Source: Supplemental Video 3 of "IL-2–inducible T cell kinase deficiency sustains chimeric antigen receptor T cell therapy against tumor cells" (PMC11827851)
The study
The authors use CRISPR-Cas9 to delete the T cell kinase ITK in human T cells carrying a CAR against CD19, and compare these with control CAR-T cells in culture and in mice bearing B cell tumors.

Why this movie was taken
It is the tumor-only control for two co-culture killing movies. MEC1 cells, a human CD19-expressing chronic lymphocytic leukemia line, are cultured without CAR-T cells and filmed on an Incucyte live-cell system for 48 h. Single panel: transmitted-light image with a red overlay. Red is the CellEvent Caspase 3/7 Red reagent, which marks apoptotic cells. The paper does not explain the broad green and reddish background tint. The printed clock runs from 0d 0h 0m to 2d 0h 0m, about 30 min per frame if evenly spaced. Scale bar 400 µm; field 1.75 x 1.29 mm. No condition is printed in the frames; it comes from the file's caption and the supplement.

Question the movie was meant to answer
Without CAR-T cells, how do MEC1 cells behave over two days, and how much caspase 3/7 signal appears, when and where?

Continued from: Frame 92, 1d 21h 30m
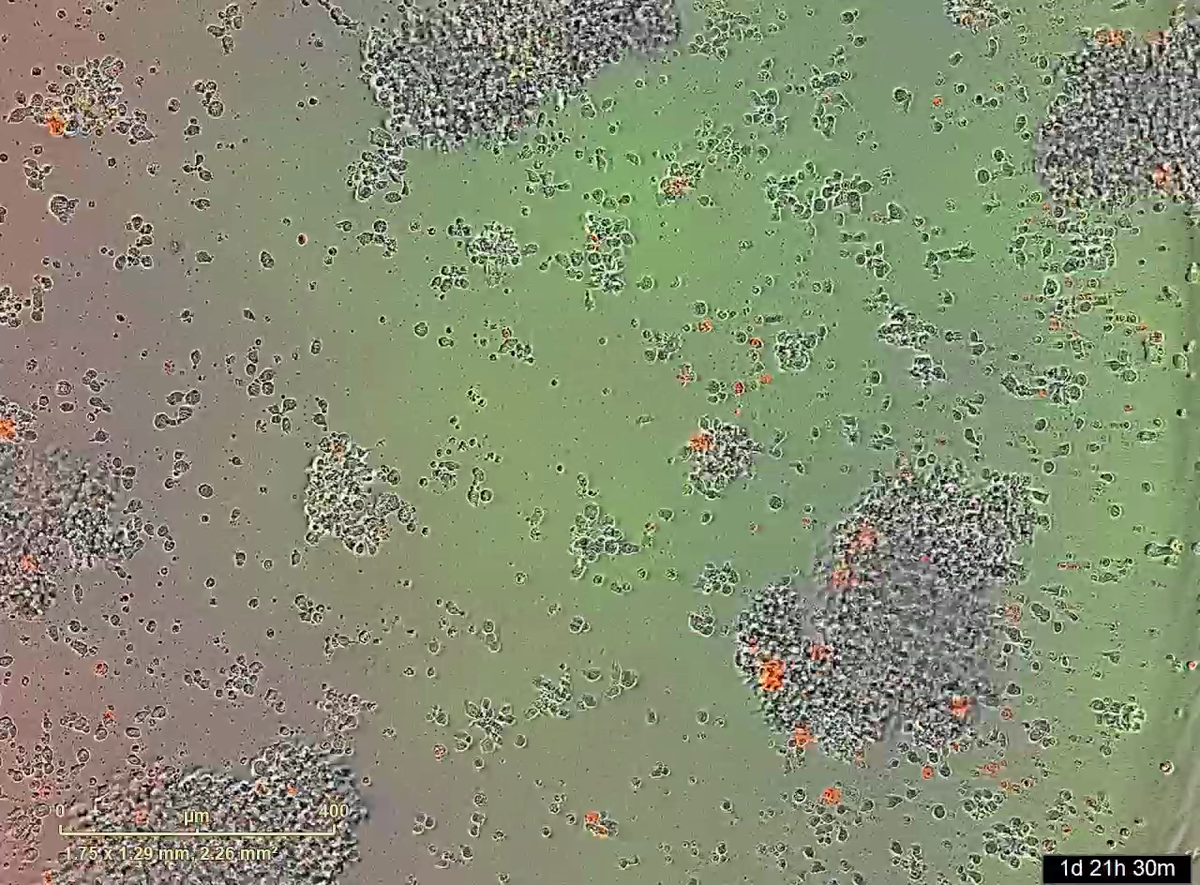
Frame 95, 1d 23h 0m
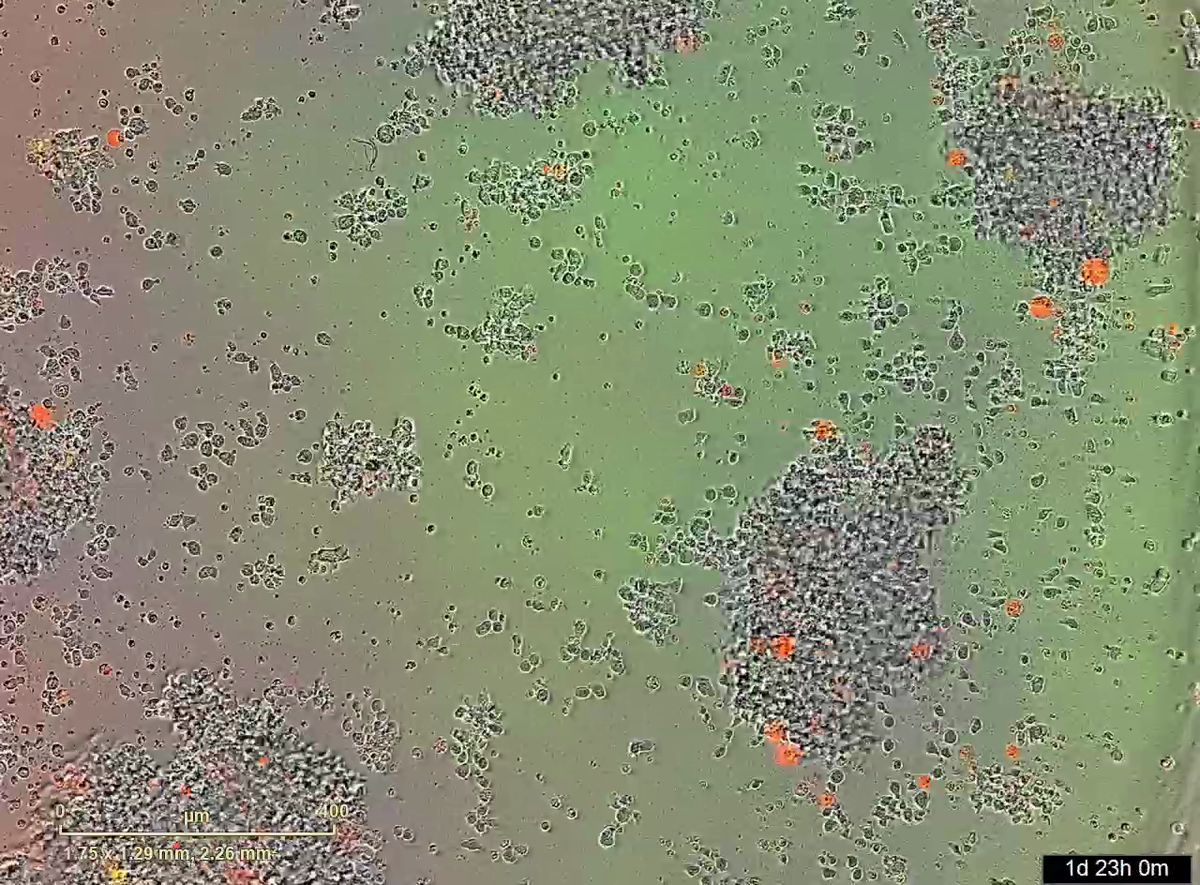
The MEC1 corner aggregate reabsorbs its own lobe and then recruits a neighbour, so the bulge was a temporary deformation rather than the start of a split. The lobe is drawn in by 1d 22h, and its bright caspase-3/7 clump persists near there while the outline smooths around it. The small mid-field cluster then closes in and is attached as an upper lobe by 1d 22h 30m. The notch beside it largely fills by 1d 23h, probably as adhesive contacts spread along the join. A positive clump, likely the one this cluster carried, stays at the outer tip, so those dead cells arrived with it.

The mass beside the well edge moves inward and contacts a loose group as a tail by 1d 23h. Two bright clumps mark this junction, and both were probably there before contact: at 1d 22h 30m one sat on the mass's near margin and one in the loose group. That favours pooling of existing dead cells over killing at contact. Some local apoptosis remains possible, but most visible cells stay negative.

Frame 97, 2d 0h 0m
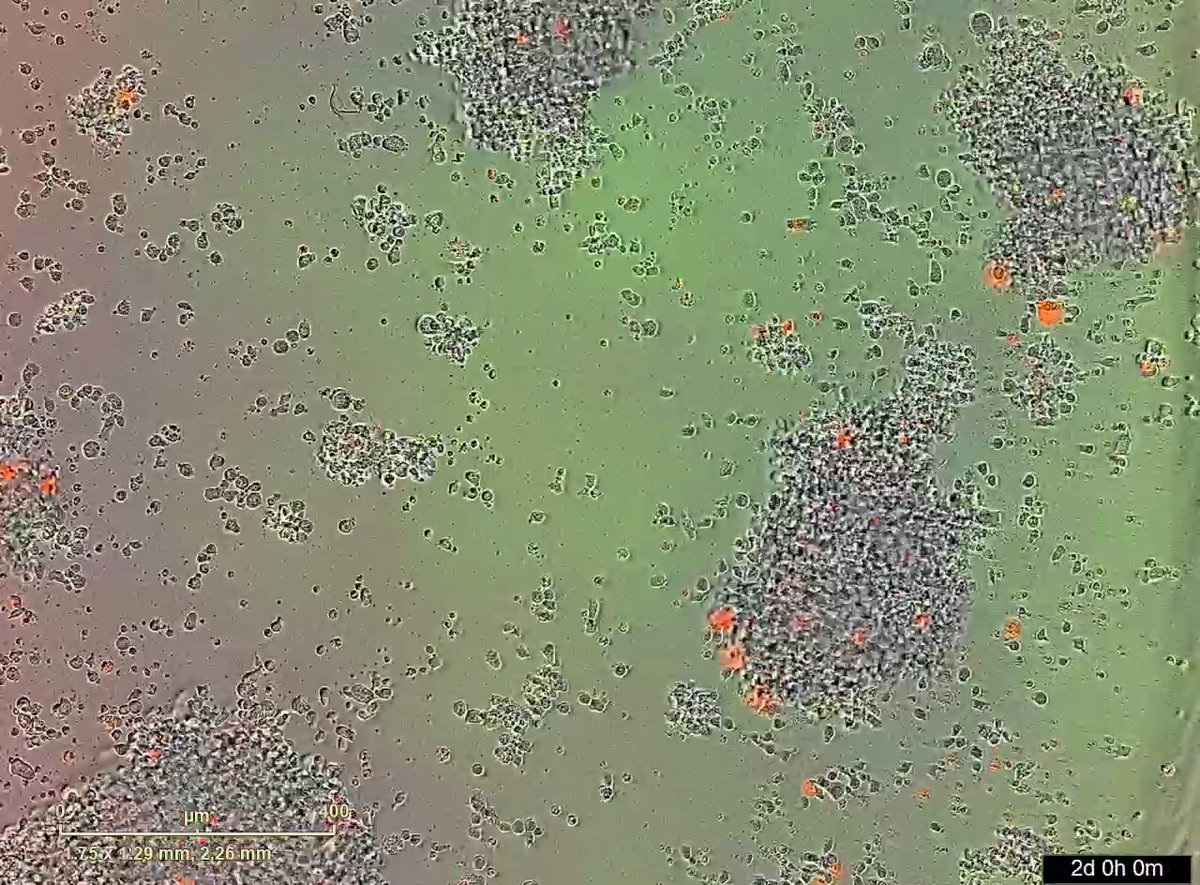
The MEC1 aggregates are still remodelling at 48 h. The corner aggregate smooths by 1d 23h 30m, then extends a loose upper tail by 2d 0h, either from recruited cells or from its own cells moving out. One caspase-3/7 clump seen within it appears to shift to the lower margin and joins two others there, while the clump at its upper tip ends up inside the outline. Dead cells are thus probably carried both outward and inward. The tail contact at the well-edge mass did not hold: the loose group is separate by 1d 23h 30m, and the mass then spreads into a lobed shape.

Without CAR-T cells, MEC1 cells spent two days gathering into a few large, changeable aggregates. Apoptotic signal rose clearly but stayed small in extent: from a few bright objects in the field to a little over forty, covering under 1% of it, often at aggregate margins and with no population-wide wave. Most visible cells stay negative, though aggregate interiors are hard to read and proliferation was not measured. Clustering and patchy caspase activity therefore need no T cells, and killing must be judged above a baseline that itself climbs with time.

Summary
MEC1 cells are leukemic B cells that, without T cells, assembled into tissue-like but changeable aggregates. At 0 h they were mostly separate and intact, with a few caspase-3/7-positive cells. By 4 to 6 h they had gathered into compact clusters, probably by crawling and cell-cell adhesion; LFA-1/ICAM-1 is a plausible but untested link, since MEC1 cells display ICAM-1 (PMC4146575). From about 8 h, clusters also fused. Contacts often began as narrow necks, broadened, then rounded up over one to four hours, which suggests that cells inside exchanged neighbours. Some contacts failed, some links broke and some masses stretched or grew lobes, so crawling and currents probably competed with adhesion. Failure was not final: an upper and a mid-field cluster that nearly touched and parted at 1d 10h 30m ended up in one mass at 1d 17h. Several large masses dominated by 1d 10h, and mergers continued past 1d 17h. At 48 h, a few very large aggregates remained among many singles and small groups. Caspase-positive objects became clearly more numerous while staying a small minority, and clumps of them were collected, moved around and sometimes left behind by the aggregates. Division probably contributed cells, but was not resolved.

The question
The movie answers this partly. The behaviour is clear: the cells go from dispersed (0 h) to many clusters (16h 30m) to a few large aggregates (1d 10h to 2d 0h). Bright caspase objects number only a few in the first 6 h, about 20 by 9 to 12 h, about 25 to 35 from 12 h to 1d 14h, and about 45 from 1d 15h onward, covering roughly 0.7% of the field at the end. They appear first as scattered cells, then more often as foci on large aggregates and bright clumps at their margins. No population-wide wave of apoptosis appears, and most visible cells stay negative. By the same count, both CAR-T co-culture movies reach about 65 objects at 15 to 24 h, roughly three times this control, but fall below it by the second night. There the CAR-T reporter may mask the signal and old dead cells may lose it, so an end-point snapshot would mislead. The numbers depend on the brightness cut-off, a clump counts once, clumps move through view, aggregate interiors are hard to read, and persistent signal mixes old with new deaths. One field without cell counts cannot give a death rate or proliferation.

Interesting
1. Dead cells gather in rounded, multicellular clumps at aggregate margins (three on one aggregate at 2d 0h). Aggregates may sort out cells that have lost adhesion, although deaths could also start there. Fairly sure of the clumps, unsure of the cause. Test: confocal time-lapse with a nuclear label and pre-labelled dead cells mixed in.

2. Fusing aggregates round up slowly and sometimes fail or deform, like a weakly cohesive fluid. An earlier description found MEC1 cells mainly solitary, with few and small aggregates (PMC4146575), so the large masses here may reflect density, medium, stock or well shape. Fairly sure of the behaviour; the role of crawling versus currents is a guess. Test: vary seeding density, block LFA-1/ICAM-1, inhibit actin or myosin, and track inert beads to measure flow.

3. Many singles and small groups remain at 48 h. They could be a less adhesive subset, cells exchanging with aggregates, or newly divided cells. Sure they persist, unsure why; dense aggregates might also shield cells from CAR-T contact. Test: photoconvert single cells and follow them, sort both fractions for adhesion molecules and CD19, and compare killing of dispersed and aggregated targets.

